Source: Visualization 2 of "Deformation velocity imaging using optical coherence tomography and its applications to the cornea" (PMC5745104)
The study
The authors use the phase of optical coherence tomography (OCT) signals to map very slow internal movements in human donor corneas hung by a suture in a vial of solution.

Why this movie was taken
It applies the method to a long-stored cornea that kept an abnormal epithelium but had no intact endothelium, after transfer from culture medium to hypertonic 20% dextran. Each frame is one cross-section, computed from 10 scans over 5 s. Colour gives axial velocity relative to the epithelial interface (the upper edge), in nm/s: green near zero, yellow to dark red negative, cyan to dark blue positive. The lower edge is the endothelial side. White is outside the segmented cornea. Whole-cornea drift is removed from the velocities but can still shift its position in the frame. A thin slanted line near 750 µm depth in the first frame is an artefact. Axes are in µm; the printed clock is h:min:s. Imaging was every minute for the first 40 to 60 min, then every 10 min.

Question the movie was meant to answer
Where in the cornea's depth does the tissue deform in this solution, in which direction and how fast, and does this change over time?

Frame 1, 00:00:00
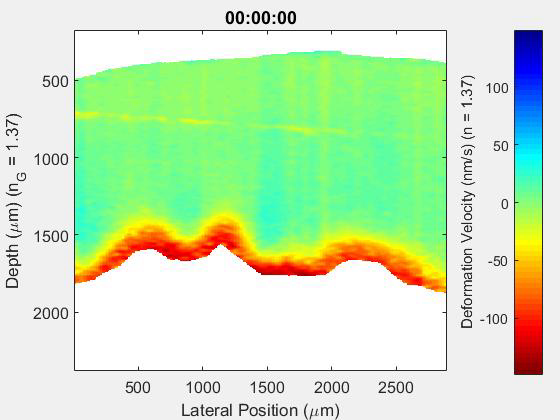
The stroma makes up most of the cornea: stacked collagen lamellae with keratocytes between them and charged proteoglycans that draw in water. In a living eye the epithelium limits water entry at the front, while endothelial cells pump ions out at the back, water follows, and the tissue stays thin and clear. This donor cornea has no intact endothelium, so its stroma has evidently swollen in storage: it is about 1.2–1.5 mm thick, against roughly 0.55 mm in a healthy eye, and its posterior face is thrown into folds. The transfer to dextran tests where an osmotic pull can draw that water back out.

Already the deformation is confined to the posterior stroma. Velocity falls from near zero to about −100 nm/s or beyond across only the last 200–250 µm, and this layer follows every fold, as expected if water crosses the exposed back surface. The negative sign probably means that this surface is moving toward the epithelium, so the layer is thinning. The rest of the stroma shows almost no velocity gradient, so it is barely straining; the faint vertical columns are probably referencing error. The epithelium, though abnormal, may still be blocking water loss at the front, but stiffer anterior lamellae could also contribute.

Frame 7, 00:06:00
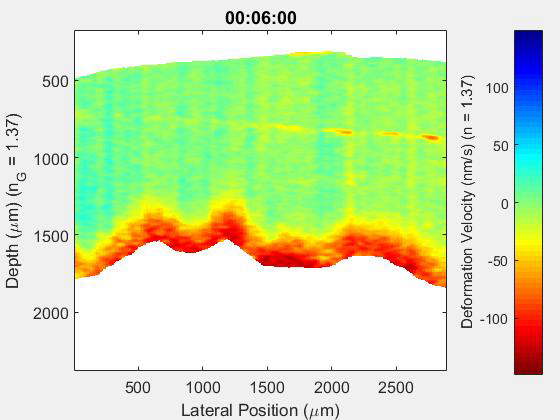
The posterior stroma is losing volume, and the water loss is reaching deeper. The folded posterior face has moved roughly 40–50 µm toward the epithelium, while the front has hardly shifted, so the cornea has really thinned. A speed of 100–120 nm/s sustained for six minutes predicts about 40 µm, which supports the earlier reading of the negative sign.

The straining layer has widened to roughly 220–280 µm, though noisier data now blur its inner limit. Surface speed is much the same, so compression is probably spread over more lamellae and gentler in each. Such inward spread fits water draining slowly through the collagen–proteoglycan matrix, with deeper layers yielding only as those behind them dry; dextran entering the tissue could also contribute.

One correction: the weak positive velocity above an outward fold strengthened with depth and persisted for minutes, so it may be slight real expansion rather than only referencing error.

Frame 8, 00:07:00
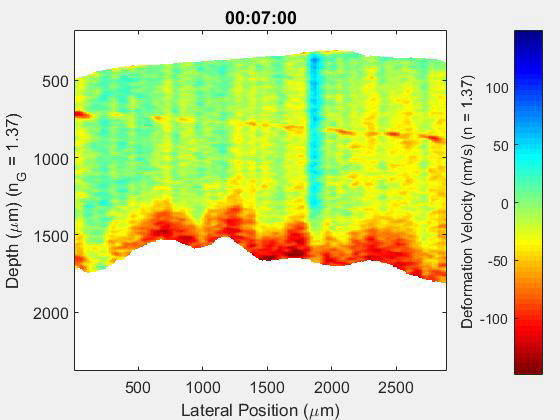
The posterior stroma is still compressing at about the same rate, with about −80 to −130 nm/s along most of the posterior face and a layer roughly 200–280 µm deep. One minute at that speed would move the face only 6–8 µm. Yet the outward fold right of centre has risen about 40–50 µm, while the inward fold beside it has flattened and shifted sideways. Water loss through thickness cannot explain such opposite changes; a small step on the epithelial side also shifted, so the suspended cornea probably turned, bringing a slightly different section into view. Real refolding remains possible.

The strong positive column is a referencing offset, because it begins at full strength at the epithelial interface; beneath it, velocity still swings by about 100 nm/s, so compression continues there. The more negative anterior stroma at right is probably also offset and noise, not new anterior strain.

This jump does not undo the earlier evidence of thinning. Over the first six minutes the cornea thinned smoothly, by about 6–12 µm each minute with its folds unchanged, so that shift still supports the negative sign as motion toward the epithelium.

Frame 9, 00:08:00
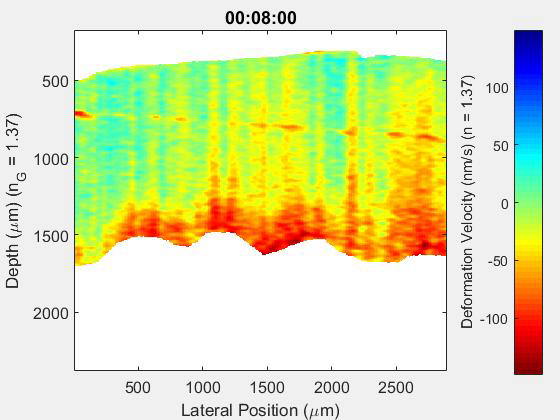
The posterior stroma is still being compressed, at about −80 to −130 nm/s along much of the posterior face, so the dextran is probably still drawing water out through the back. The rate is not uniform: the outward folds at far left and right of centre reach only about −20 to −70 nm/s, yet the central outward fold is among the fastest, so fold shape alone does not set water loss.

The posterior face sits up to 150 µm or more closer to the epithelium at right, where one minute of compression would give 6–8 µm. The other folds and the epithelial step have slid sideways, so a changed section, perhaps with refolding, explains this better than thinning.

Last minute's positive column has vanished, as a referencing offset should. One correction: at far right, velocity starts near zero anteriorly and grows more negative from mid-stroma backward, so I dismissed strain there too readily; deeper compression is possible, though noise or the new section could mimic it.

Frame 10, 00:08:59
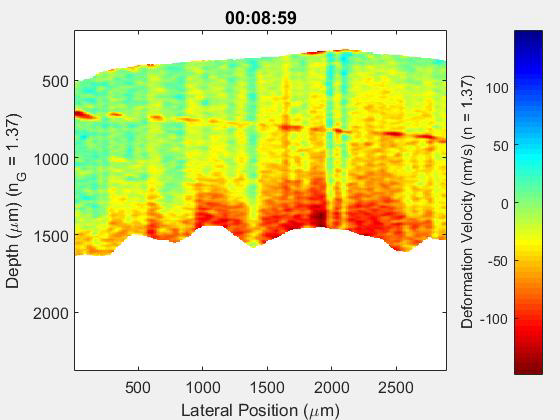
The posterior stroma is still being compressed, and in the right half the strain now appears to reach farther forward. There velocity falls gradually from near zero beneath the epithelium, to about −40 to −60 nm/s in mid-stroma, to −100 to −130 nm/s at the back. The steepest part spans roughly 400 µm, whereas the left anterior and middle stroma stay near zero. This strengthens last minute's hint of deeper compression on the right, probably because water is now draining from deeper lamellae. One noisy map of a changed section cannot prove a steady advance.

The posterior face right of centre lies up to about 150 µm closer to the epithelium, against the 6–8 µm that compression predicts, and the epithelial step has gone. A different section, perhaps with refolding, remains likelier than sudden thinning.

Correction: the central outward fold, among the fastest last minute, now reads only about −10 to −50 nm/s beneath a positively offset column, so these single-minute rankings cannot show how fold shape affects water loss.

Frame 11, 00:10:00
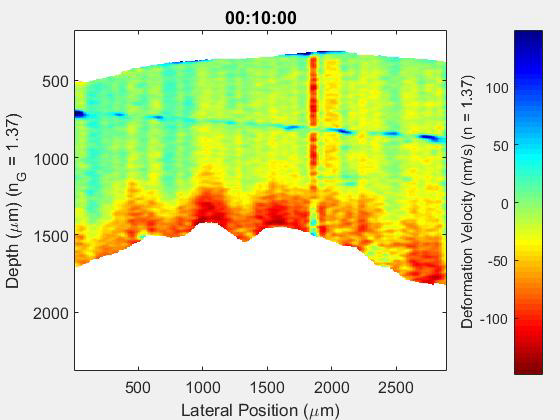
The posterior stroma is still being compressed, and the strain is again confined to roughly its last 250-350 µm, with near-zero velocity through most of the stroma in front. The layer bends with the folds, as expected if dextran draws water across the exposed back surface. The two central inward folds reach about −110 to −140 nm/s, while the outward fold between them has regained roughly −60 to −90 nm/s.

At far right, the posterior face lies nearly 300 µm farther from the epithelium, yet the tissue above it still reads about −100 nm/s. Swelling could not add that thickness in a minute, so a different section is likelier.

The strongly negative column starts at the epithelial interface, so it is an offset; its positive lower end is probably phase wrapping, not expansion.

Correction: mid-stromal strain at right has disappeared, so the deeper drainage I inferred there is unsupported; offsets or a changed section could have mimicked it.

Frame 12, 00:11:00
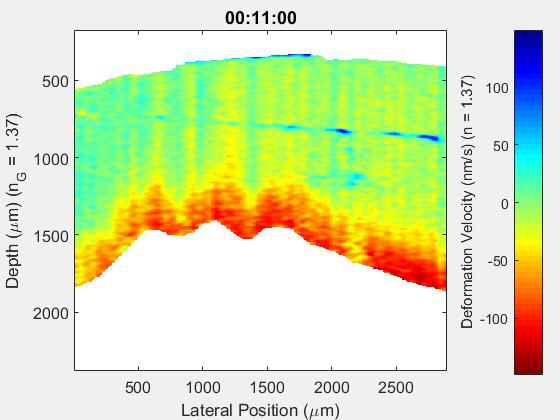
The posterior stroma is still being compressed, and the straining layer now runs almost unbroken along the whole posterior face, about 200–350 µm deep. It bends around every fold, so distance from the bare back surface, rather than depth below the epithelium, sets where lamellae strain. That fits water leaving through this face into the dextran. The stroma in front stays near zero, with no sign of the strain advancing this minute.

The tissue that lay under the strongly negative column now reads about −70 to −110 nm/s, supporting offset and phase wrapping there rather than expansion. On the right flank, much of the stroma that read near zero at the back now reaches −80 to −120 nm/s, but a weaker gap remains beside it, so that local contrast is probably noise or a changed section.

At far left the cornea appears about 80 µm thicker although its back still moves inward, and epithelial steps have reappeared; again a different section is likelier than swelling. Through the centre, thickness is unchanged within what a 6–8 µm loss could reveal.

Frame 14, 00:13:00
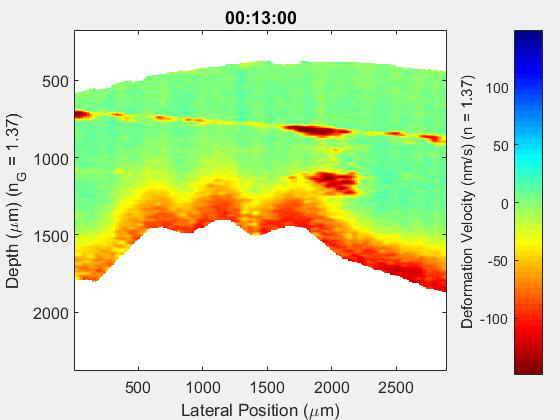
The posterior stroma is still being compressed, with no clear forward spread in these two minutes. Velocity falls smoothly from near zero to about −80 to −120 nm/s along most of the back, and the anterior stroma is now quieter still. The compressing layer is about 260–300 µm deep on the right flank and 350–390 µm elsewhere. That is deeper through the centre than at six minutes, although the changed section prevents a strict comparison. The slow gap on the right flank has filled in, supporting noise rather than locally blocked drainage. The far left remains slower, at about −40 to −80 nm/s.

The dark patch in front of this layer is probably not strained tissue. It stayed in place and switched from positive to strongly negative together with the slanted artefact, as stationary reflections would while the cornea drifts. The epithelial surface has sunk about 20–50 µm, or 150–400 nm/s, mostly faster than the velocity scale can show, so the patch's sign has probably wrapped and tells nothing about the direction of drift or of thinning.

The cornea looks roughly 15–50 µm thinner in most places, against 12–16 µm predicted, but shifts in the epithelial outline prevent a firm measurement.

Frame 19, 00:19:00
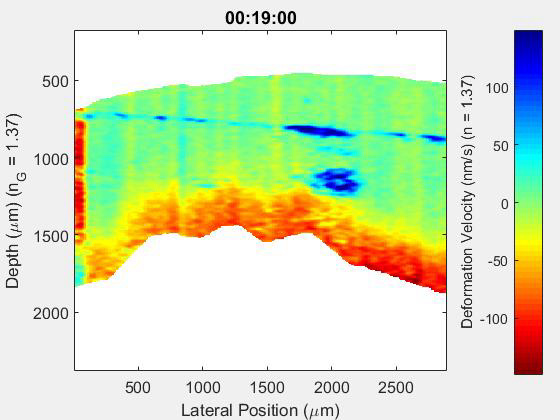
The posterior stroma is still losing volume, and on the right flank the water loss is reaching deeper. There the compressing layer has thickened step by step from about 260–300 to 340–380 µm, in a place clear of the reflections. Through the centre it is about 320–350 µm deep and has not measurably changed. At the back, central speeds have eased only slightly, from about −90 to about −80 nm/s, while the right flank still reaches −100 to −120. Deeper layers yielding as those behind them dry would explain both changes, and dextran entering the outer lamellae could also weaken the pull.

The epithelial surface has sunk about 70–105 µm, against 5–55 µm for the back, so the cornea looks roughly 15–85 µm thinner, about 55 on average; these speeds predict about 25–45 µm. This supports thinning, although the folds slid sideways.

The far-left negative column is probably offset, because the epithelium there has reached the stationary reflection and may be referenced to it. The reflection patch has meanwhile turned positive although the epithelium kept sinking, so its sign does not report the direction of drift.

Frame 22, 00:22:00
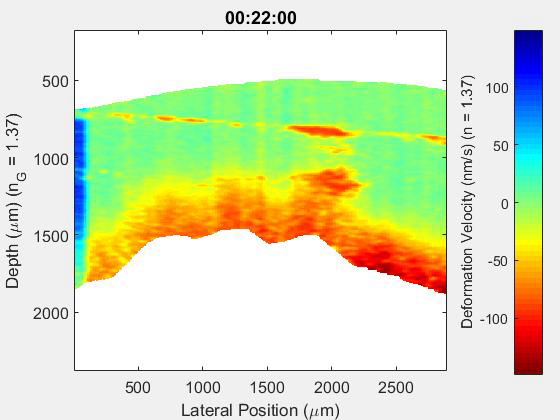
The posterior stroma is still losing volume, and the pattern has barely changed in three minutes. Velocity falls from near zero to about −75 to −85 nm/s through the centre and −100 to −125 at the right flank, over a layer now roughly 340–400 µm deep on the flanks. The centre has hardly slowed further, so an approach to osmotic balance there remains unproven. The right flank's faster compression has persisted, making a real regional difference likelier, perhaps from more permeable, wetter matrix. Thickness alone cannot explain it, because the thick left flank stays slow.

Right of centre, part of the forward bulge arises because the reflection patch now reads negative and merges with the strain. At far left, the tissue offset is again opposite in sign to the reflection, supporting mistaken referencing; beneath it, velocity still drops by about 70–90 nm/s, so that edge is compressing too.

The epithelium sank about 20–45 µm while the back moved by less than about 20, so the cornea appears 15–45 µm thinner, against 11–25 predicted.

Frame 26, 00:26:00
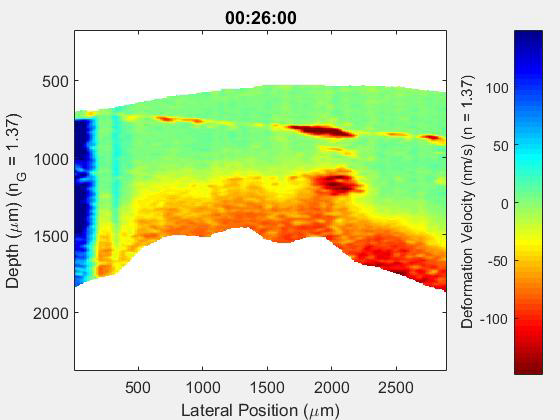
The posterior stroma is still losing volume, and deeper lamellae keep joining in. The compressing layer is now about 390–430 µm deep, against 340–400 four minutes ago and 200–250 at the start. The spread is seen on the right flank, away from the reflection patch, so the reflection cannot be its whole cause. Back-surface speeds remain about −70 to −85 nm/s in the centre and −90 to −115 on the right flank, so the regional difference persists. Stroma is known to conduct water less well as it is compacted (PMC5969749), so the dehydrating rear lamellae may themselves be slowing drainage from those ahead.

Near the apex the cornea looks roughly 30–40 µm thinner, against 14–22 predicted. The right flank lost about 40–55 µm, again more than the 25–28 its speed predicts.

The far-left offset vanished briefly, exposing posterior compression of about −40 to −70 nm/s, then returned wider as the epithelium sank onto the reflection. The bulge right of centre also shrank when the reflection faded, so both earlier artefact readings hold.

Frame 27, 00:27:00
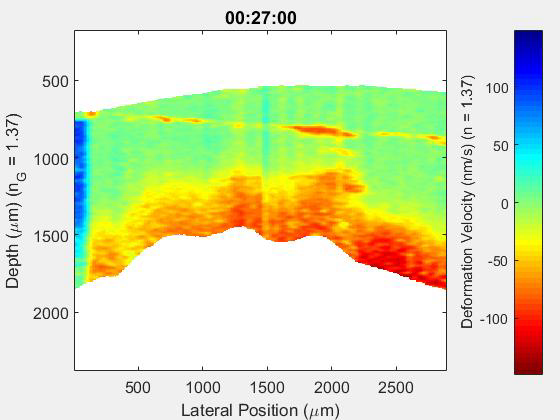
The posterior stroma is still losing water at nearly the same rate, so the pull of the dextran has not measurably weakened this minute. The back surface reads about −70 to −85 nm/s through the centre and about −110 on most of the right flank, as fast as a few minutes ago, with near-zero velocity in the stroma ahead. One minute at these speeds would thin the tissue by only 4–8 µm, and neither face has clearly moved by more than that.

The far-left flank now shows its own compression more plainly, at about −40 to −75 nm/s, because a narrow offset column there has gone. At the extreme edge the offset has weakened, and velocity still drops by about 80–100 nm/s toward the back, so that tissue is probably compressing too.

The abrupt front edge of the strain near the centre lies at the level of the fixed reflection, so it is not good evidence of drainage advancing. The right flank is free of that reflection, and there the layer is about 400–450 µm deep, so the slow inward spread does not depend on it.

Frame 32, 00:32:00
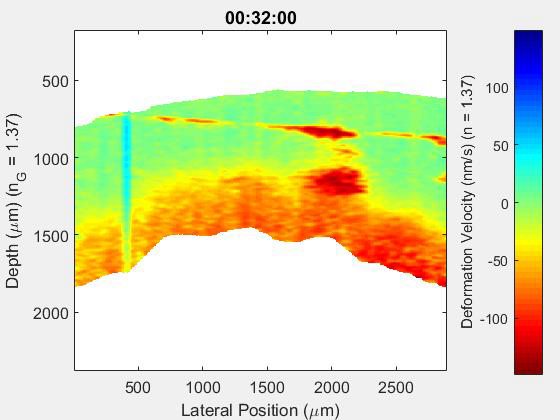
The posterior stroma is still losing volume, and the strain has moved farther forward. The compressing layer is now about 450–490 µm deep on both flanks, against roughly 400–450 five minutes ago. On the right this lies well away from the reflection patch, so the advance is probably real drainage from deeper lamellae. The back reads about −65 to −80 nm/s through the centre and −100 to −110 on the right flank, with only slight easing, so the same surface speed is now built up over more lamellae, each shrinking more gently.

The epithelium sank about 30–65 µm while the back moved by less than about 25, so the cornea looks 20–65 µm thinner, somewhat more than the 18–36 µm predicted.

The extreme left edge now shows compression of about −40 to −80 nm/s, in place of its strong positive offset. The offset has moved inward to where the sinking epithelium now meets the fixed reflection, strong support for mistaken referencing.

The strongly negative patch is that reflection too: it swung repeatedly between positive and negative while the lamellae behind it kept compressing. It blurs the layer's front edge right of centre only.

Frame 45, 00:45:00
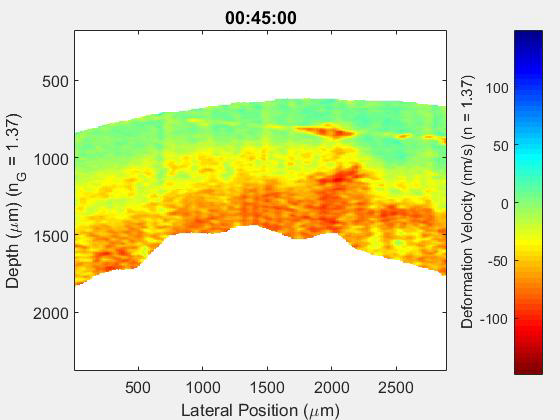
The posterior stroma is still losing volume, and the water loss now reaches well into mid-stroma. Velocity begins to fall about 550–670 µm ahead of the back face, against 450–490 µm at 32 minutes, while roughly the anterior third stays near zero. The front of the strain has advanced steadily, by about 10 µm a minute on both flanks since 13 minutes. The right flank is clear of the main reflection patch and the folds barely shifted, so neither artefact nor a changed section explains this well.

Central back-surface speed has eased slightly, to about −65 to −75 nm/s, so compression is shared among more lamellae and gentler in each. The rear lamellae are probably drier and nearer osmotic balance, so more of the water now drains from those ahead; dextran entry could contribute.

From about 38 minutes a thin curved sheet in mid-stroma often reads less negative than the tissue in front of it. Its strength changes from minute to minute, so it is probably a phase error rather than a layer taking up water. The right flank's weaker −40 to −60 nm/s beside the back face is equally patchy and does not prove re-expansion.

The apex looks about 70–95 µm thinner, against 47–70 predicted. The right edge lost more, about 120–130 µm.

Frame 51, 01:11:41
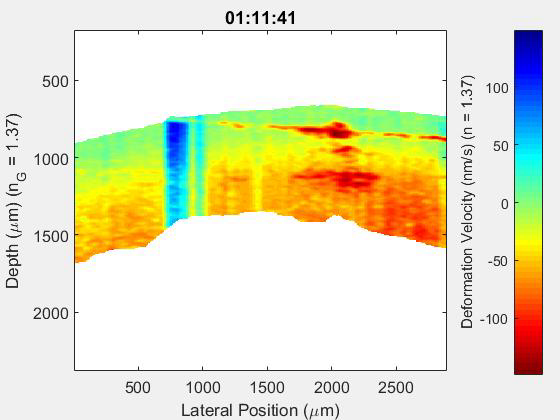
The stroma is still losing water, but in the centre the lamellae doing most of the shrinking now lie in front of the rear third. There velocity falls from near zero about 150 µm beneath the epithelium to about −45 nm/s some 450 µm below it, then stays almost flat to the back. Because only a gradient means compression, the rearmost central lamellae are mostly being carried forward. They are probably close to osmotic balance with the dextran, still passing water drained from wetter tissue ahead. This plateau is recent, since ten minutes earlier the rear was still compressing. On both flanks a gentler gradient continues to the back, reaching about −60 nm/s at left and −80 at right.

The quiet anterior zone has narrowed to roughly the first fifth of the thickness, so strain now reaches most of the stroma.

The faces have converged: the apex looks about 150–170 µm thinner, against roughly 95–140 predicted, and the edges lost over 200 µm, more than their speeds explain, so a changed section may contribute.

The positive column is an offset where the epithelium meets the reflection; its drop with depth shows compression there too. The right flank's weak zone came and went, and the thin mid-stromal sheet vanished by about 52 minutes, so neither marked lasting re-expansion.

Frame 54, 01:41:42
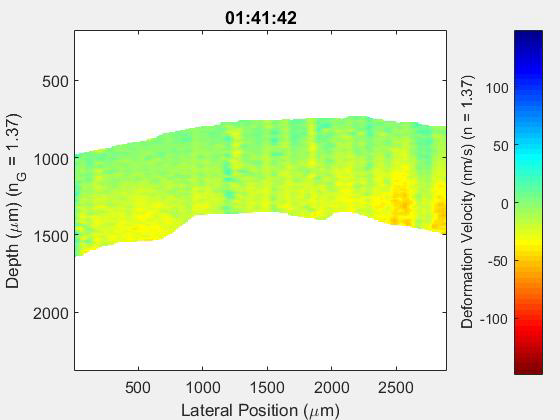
The stroma is still losing water, but the loss is running down everywhere. Central back-surface speed fell from about −45 nm/s through roughly −30 to about −20 now, in similar steps every ten minutes. The right flank fell from about −80 to −30, with patches at −40 to −60, and is still the slowest to settle, so its regional lag persists. No broad positive gradient toward the back appears, so the cornea is slowing rather than re-swelling.

The stroma near the centre is now about 600 µm thick, having lost roughly 65–75 µm, close to the 55–60 these speeds predict. The edges lost about 110–155, again more than predicted.

Swelling pressure is known to rise as the stroma loses water and its fixed charges are packed closer (PMC5493790), so it is probably nearing balance with the dextran's pull. Lower water permeability of the dried matrix, or dextran entry, could also slow loss.

Averaged across the column noise, the remaining gradient falls almost evenly through the rear three quarters of the thickness. The central plateau has therefore faded: what shrinkage remains is spread through nearly the whole stroma instead of being held in one layer.

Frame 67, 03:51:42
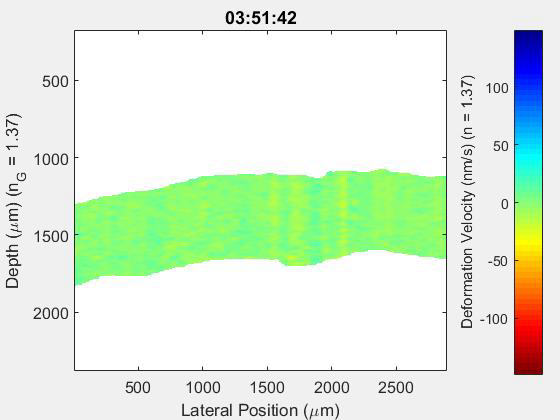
The stroma has stopped losing water within what the maps can show, so its swelling pressure is probably balanced against the dextran's pull. Shrinkage faded rather than stopping abruptly: back-surface speed, averaged across the section, was about −20 nm/s near 01:50, under 10 by about 02:20, and indistinguishable from zero by 03:30. The right flank settled over the same period, so its lag was a delay in reaching the same state.

Most of the thinning came in the first hour or so. The centre lost about 40–80 µm, the thicker flanks about 105–165, leaving the cornea a fairly even 510–560 µm, close to normal. Wetter regions losing more until thickness evens out favours balanced swelling pressure over drainage merely blocked by dried matrix. Mean thickness has held near 530 µm since about 03:10, which agrees with the velocities and leaves little room for slow hidden loss. No clear positive gradient yet indicates re-swelling.

Brief strongly negative spots in the anterior stroma stayed at fixed depth while the cornea sank past, so they were the stationary reflection, not renewed strain.

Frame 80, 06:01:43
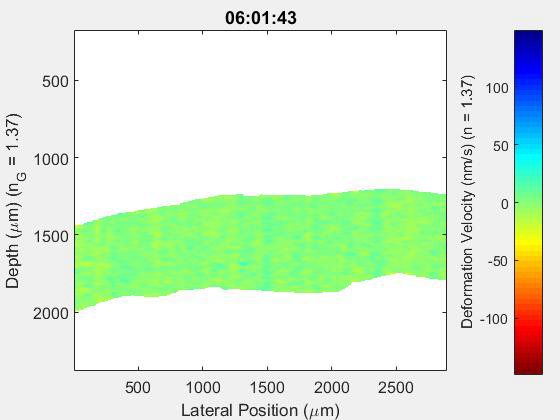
The stroma has begun, weakly, to take water back up. From about 04:30 to 05:50 velocity rises gently with depth, reaching about +2 to +5 nm/s at the rear when averaged across the section. The same sign appears through the centre and on the right flank, and more weakly at left. This is the reverse of the earlier compression, and the rise is spread through the depth rather than confined to the back. By 06:01 it has returned to about zero, so the uptake is slow and not steady.

The mean thickness rose from about 530 to 575 µm. The velocities account for roughly 20 µm of that. The centre gained about 60 µm and the flanks 15–35, with much of the central gain arriving within 20 minutes near 05:10, as the posterior fold slid and broadened. A changed section therefore probably adds the rest.

Dextran can enter the stroma of stored corneas despite its size (PMC3501186), and would then weaken the osmotic pull that thinned it. Entering dextran would also raise the refractive index and lengthen the optical path, so part of the apparent swelling may not be water.

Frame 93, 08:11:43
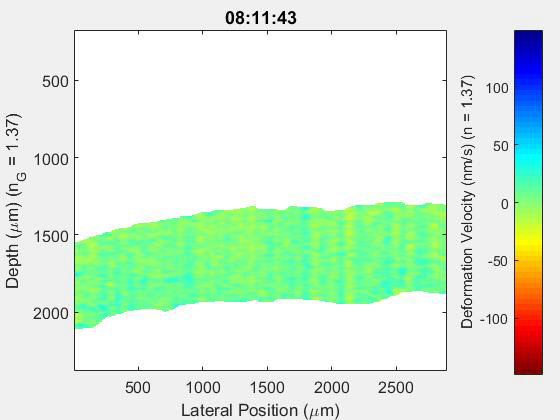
The stroma paused near osmotic balance and then began to expand slowly again. From about 06:00 to 06:50 velocities averaged across the section stay within about 3 nm/s of zero, slightly negative if anything. From about 07:00 the deeper stroma turns positive, fluctuating at first between about +1 and +4 nm/s, and reaching about +5 by 08:11. The gradient is shared by left, centre and right and grows gradually with depth, so it is not a single referencing column or one local fold. It fits slow water uptake through much of the thickness, perhaps as dextran enters and weakens the osmotic pull; rising refractive index from that dextran could mimic part of it.

These speeds predict only about 15 µm of swelling over the 130 minutes, and mean thickness rose by about 5 to 10 µm, to roughly 580. The outline is thus too unsteady to confirm so small a gain.

The local changes are larger: the right gained up to about 55 µm while the centre lost up to 30. They follow the step in the posterior face, which slid some 200–300 µm toward the right flank as the cornea sank and tilted. A shifting section, or a fold relaxing sideways, explains those better than local swelling.

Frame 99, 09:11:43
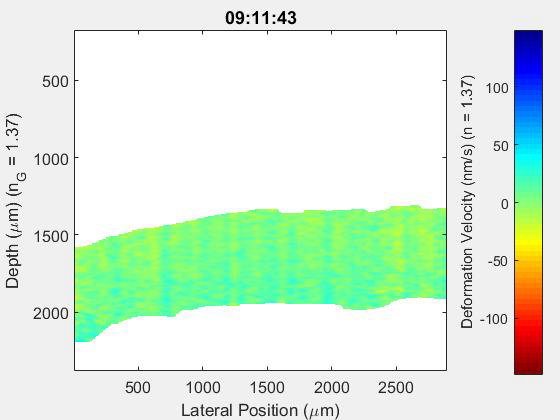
The stroma is now expanding slowly, so the balance with the dextran has tipped toward re-swelling. Averaged across the section, velocity rises smoothly with depth to about +7 to +10 nm/s at the rear, against +5 to +6 an hour ago. The rise is present at left, centre and right in every map of this hour, including the quiet ones, so noise does not explain it. Because the gradient runs through most of the depth, the whole stroma is probably taking up water rather than one layer at the back. Dextran entering the tissue and weakening the pull is a likely cause, and its higher refractive index could exaggerate the effect.

These speeds predict nearly 30 µm of gain in the hour, whereas mean thickness rose by about 10 µm, to roughly 590. Both faces sank together and the outline shifts by several micrometres between maps, so the true rate remains uncertain.

The extreme left edge gained more, about 40–60 µm, as its posterior lip descended. The deepest stroma there reads about +5 to +15 nm/s, with patches at +20 to +30, which could supply much but perhaps not all of that gain; a fold sliding into the section may add to it.

